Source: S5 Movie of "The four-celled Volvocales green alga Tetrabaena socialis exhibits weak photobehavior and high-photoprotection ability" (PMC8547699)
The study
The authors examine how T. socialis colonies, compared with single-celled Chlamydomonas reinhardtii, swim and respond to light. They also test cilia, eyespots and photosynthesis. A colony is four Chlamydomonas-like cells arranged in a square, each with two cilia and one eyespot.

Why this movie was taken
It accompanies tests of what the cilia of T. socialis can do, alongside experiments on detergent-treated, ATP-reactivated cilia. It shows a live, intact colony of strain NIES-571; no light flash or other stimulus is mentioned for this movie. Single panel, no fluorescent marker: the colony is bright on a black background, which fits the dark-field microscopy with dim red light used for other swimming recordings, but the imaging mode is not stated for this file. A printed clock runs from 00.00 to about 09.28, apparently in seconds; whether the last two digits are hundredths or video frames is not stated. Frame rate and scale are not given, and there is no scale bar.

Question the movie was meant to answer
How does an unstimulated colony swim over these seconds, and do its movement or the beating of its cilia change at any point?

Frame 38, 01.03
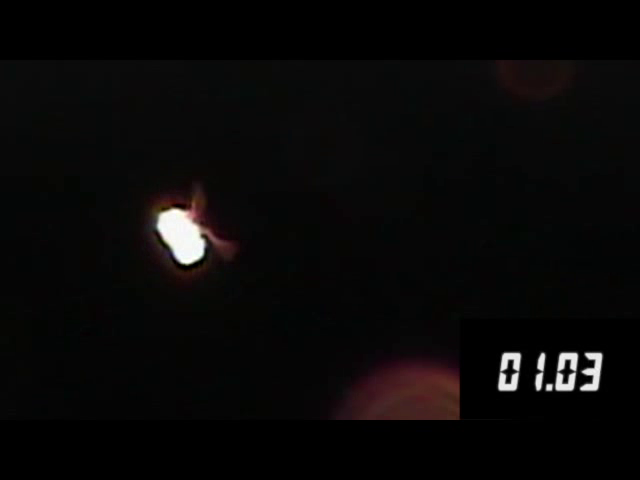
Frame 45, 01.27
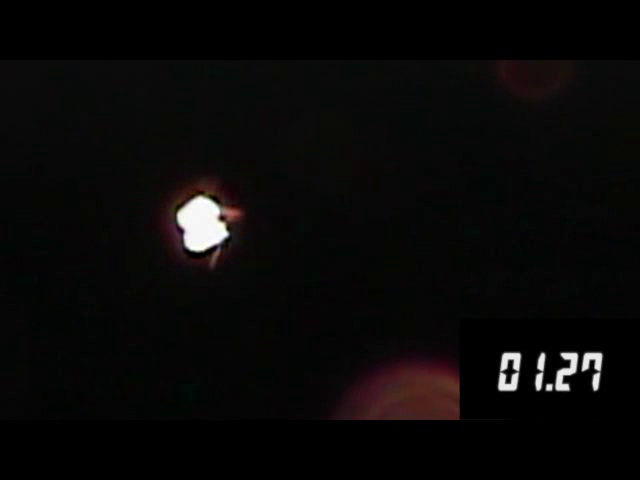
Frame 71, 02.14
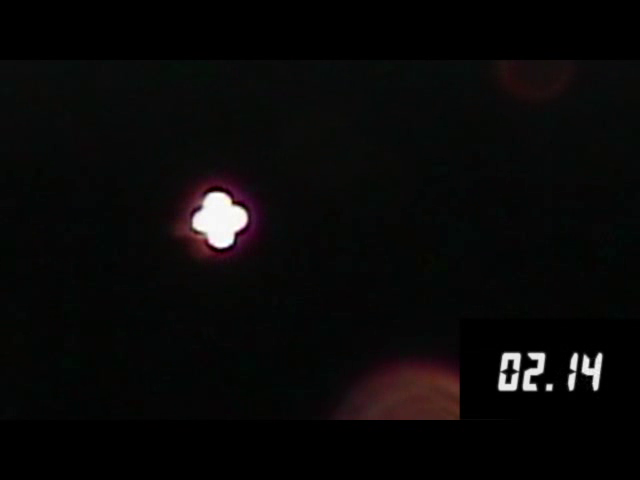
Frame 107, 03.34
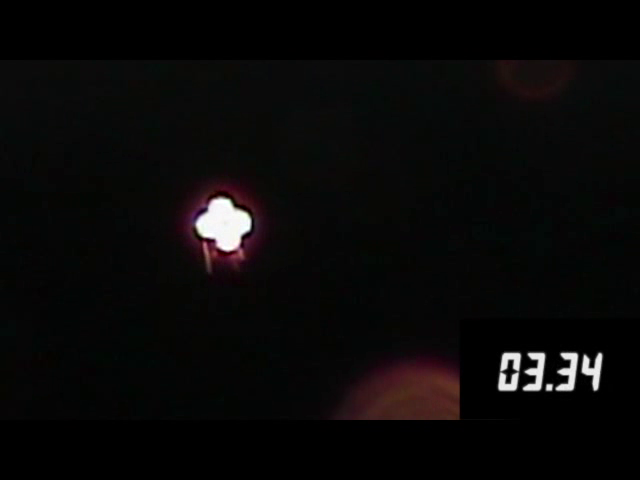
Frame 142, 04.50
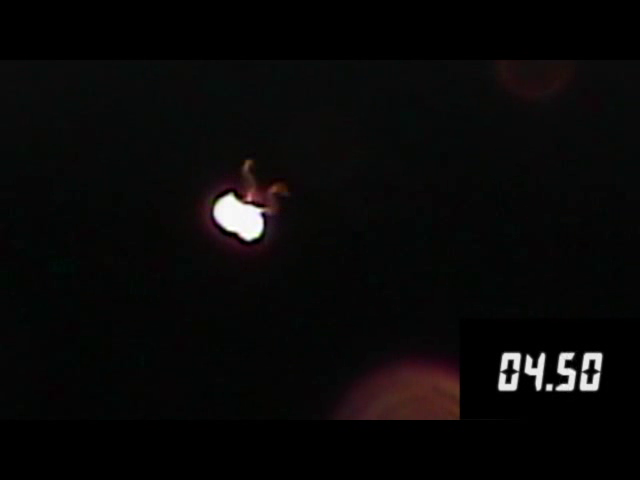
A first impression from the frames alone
The stall contains a tip-over and return: cilia point ahead, then behind, then ahead again, and swimming resumes roughly on the old course. Seen: cilia lie on the side the colony is travelling toward at 01.20-01.74. They lie on nearly the opposite side from about 02.14 to 03.60, then return to the first side from 03.87-04.14. The four-cell face, with its central gap, shows at each changeover (about 01.74 and 03.60-03.87), so the anterior axis passes through the line of sight twice. Travel afterwards differs by only a few tens of degrees from the last heading before the stall. Inference: this is an ordered pitch excursion rather than random tumbling. Either the front rocks out and back, or the colony makes a complete somersault; a flat view cannot separate these. A full loop or a restored heading would each suggest a coordinated imbalance between cells, or a pivot on the glass. The notes record the tilts but not this pairing or the near-recovery of heading.

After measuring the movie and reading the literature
Stalled four-celled alga turns over in place
In the one stall filmed (1 of 1), a four-celled alga that stopped swimming by itself turned over in place, its cilia pointing forward, then backward, then forward again; whether it rocked or made a full somersault is not settled, and no clear backward swimming is seen in the image plane.

What cannot be decided comes first. This is one stall of one colony (1 of 1). A flat silhouette cannot separate a full somersault from a rock whose spin also reverses, and the cause cannot be tested at this frame rate.

Tetrabaena socialis normally swims ciliated face first. Here an unstimulated colony slows from about 94 to under about 10 px/s and stays nearly in place for about two seconds. The paper already reports this as a spontaneous stop with a switch from asymmetrical to symmetrical beating, and its text calls it backward swimming.

The added observation is real. The cilia point up and right (53 deg) as the colony slows, down and left (236 deg) in mid-stall, and up and right again (48 deg) at restart. The outline agrees independently: edge-on near frames 37, 90 and 145, face-on near 60 and 118, when the gap between the four cells is resolved. Whole cilia change sides while body sharpness stays constant, so focus alone does not explain it.

I favour a full turn at about 65%, against about 30% for rocking. The apparent spin of the lobes changes sign near each edge-on view: -93 deg/s, then +17 to +35, then -91 to -104. A colony with fixed spin handedness would do this only if opposite poles faced the viewer in turn. Successive quarter turns take similar times. Near face-on, at matched tilt, the cilia are sharper after frame 90 than before, suggesting a different depth. Against this, rock and loop fit the outline equally well, outline chirality is inconsistent, and at steeper tilt the sharpness difference reverses slightly. An altered waveform could reverse spin by itself. Unequal output from the four cells is a plausible driver, but untested.

Two claims are narrowed. 'The old course' depends on the window: the last heading before the stall is matched, but one-second chords differ by 0 to 71 deg and the colony had already been curving. Recovery may be where the turn happened to end. Backward swimming is not seen in the image plane: the colony slid about 7 px sideways and 0.2-1.7 px cilia-ward, whereas similar tracking clearly detects reversal in the C. reinhardtii cell of S3. Motion along the line of sight remains invisible.

Nothing repeats it: S4 lasts 0.34 s and 0 of 6 S1 tracks stall. None of Figs 1, 3, S1, S2, S3 and S6 plots it. Beyond the paper's own stop, only the turnover is new; related turning by unequal flagellar force is known in Gonium and in single-celled multiflagellates.

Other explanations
ROCK OUT AND BACK (about 30%). For: equal outline fit; spin reversal at frames 95-140 could come from the reversed or symmetrical ciliary wave; mixed focus test. Against: needs pitch reversals almost exactly edge-on, at frames 90 and 145, with spin sign changes at about the same times.
FOCUS ONLY, NO TILT (under 3%). Against: the outline itself narrows to about 0.6 and reopens, the central gap appears only near face-on, body sharpness is constant, whole cilia change sides.
RANDOM TUMBLE (about 15% as cause; compatible with either geometry). For: one event; the heading was already turning. Against: roughly one plane and a near-even rate.
GLASS PIVOT (about 20% as contributor). For: almost no travel at one focal height. Against: no glass is seen and a stuck colony should not pitch so freely. Not testable here.
BACKWARD SWIMMING (the paper's text). Against, in the image plane: 7 px of sideways drift and 0.2-1.7 px cilia-ward over frames 75-105, whereas similar tracking finds clear reversal in 1 of 1 C. reinhardtii cell in S3 (heading about -14 to about 170 deg, about 200 px/s). Axial motion while face-on cannot be seen, so brief backward motion then is not excluded.

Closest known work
Nearest: PMC8547699 (opened), the same movie: reports the stop, waveform switch and recovery. What is left as new is only the turnover within the stop (1 event) and the lack of in-plane backward travel.
PMC7616084, Gonium (passages opened): unequal flagellar force around a plate colony gives helical swimming and reorientation; speed halves for seconds after a light change. Same principle; no unstimulated stop or full turn in passages read.
PMC7017343 (passages opened): multiflagellate single cells activate subsets of flagella to spin, stop and reorient.
PMC7616082 (passages opened): spontaneous run-stop-shock gait with reorientation in a single-celled octoflagellate; no somersault in passages read.
PMC3859500 (passages opened): T. socialis swims flagellar bases first while rotating; no stops in passages read.
PMC11621555 (abstract only): Chlamydomonas waveform switching and steering.

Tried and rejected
Loop versus rock by aspect ratio: equal fits, cannot discriminate. Outline chirality: first face-on view 0.00, second +0.12, other views -0.13 to +0.06; views that should share a pole (-0.13 and +0.12) disagree, so it does not support the full turn. Ciliary sharpness as a depth cue: supports the turn near face-on, opposite in sign at steeper tilt, small n, confounded by beat blur. Cilia in front of or behind cells: bodies saturated. Frame-to-frame change round the body falls from 14.5 (frames 42-51) to about 7-9 (62-131) but includes body motion, so not used as a beat measure. S1 stalls: 0 of 6 tracks. Literature searches found no colony somersault.

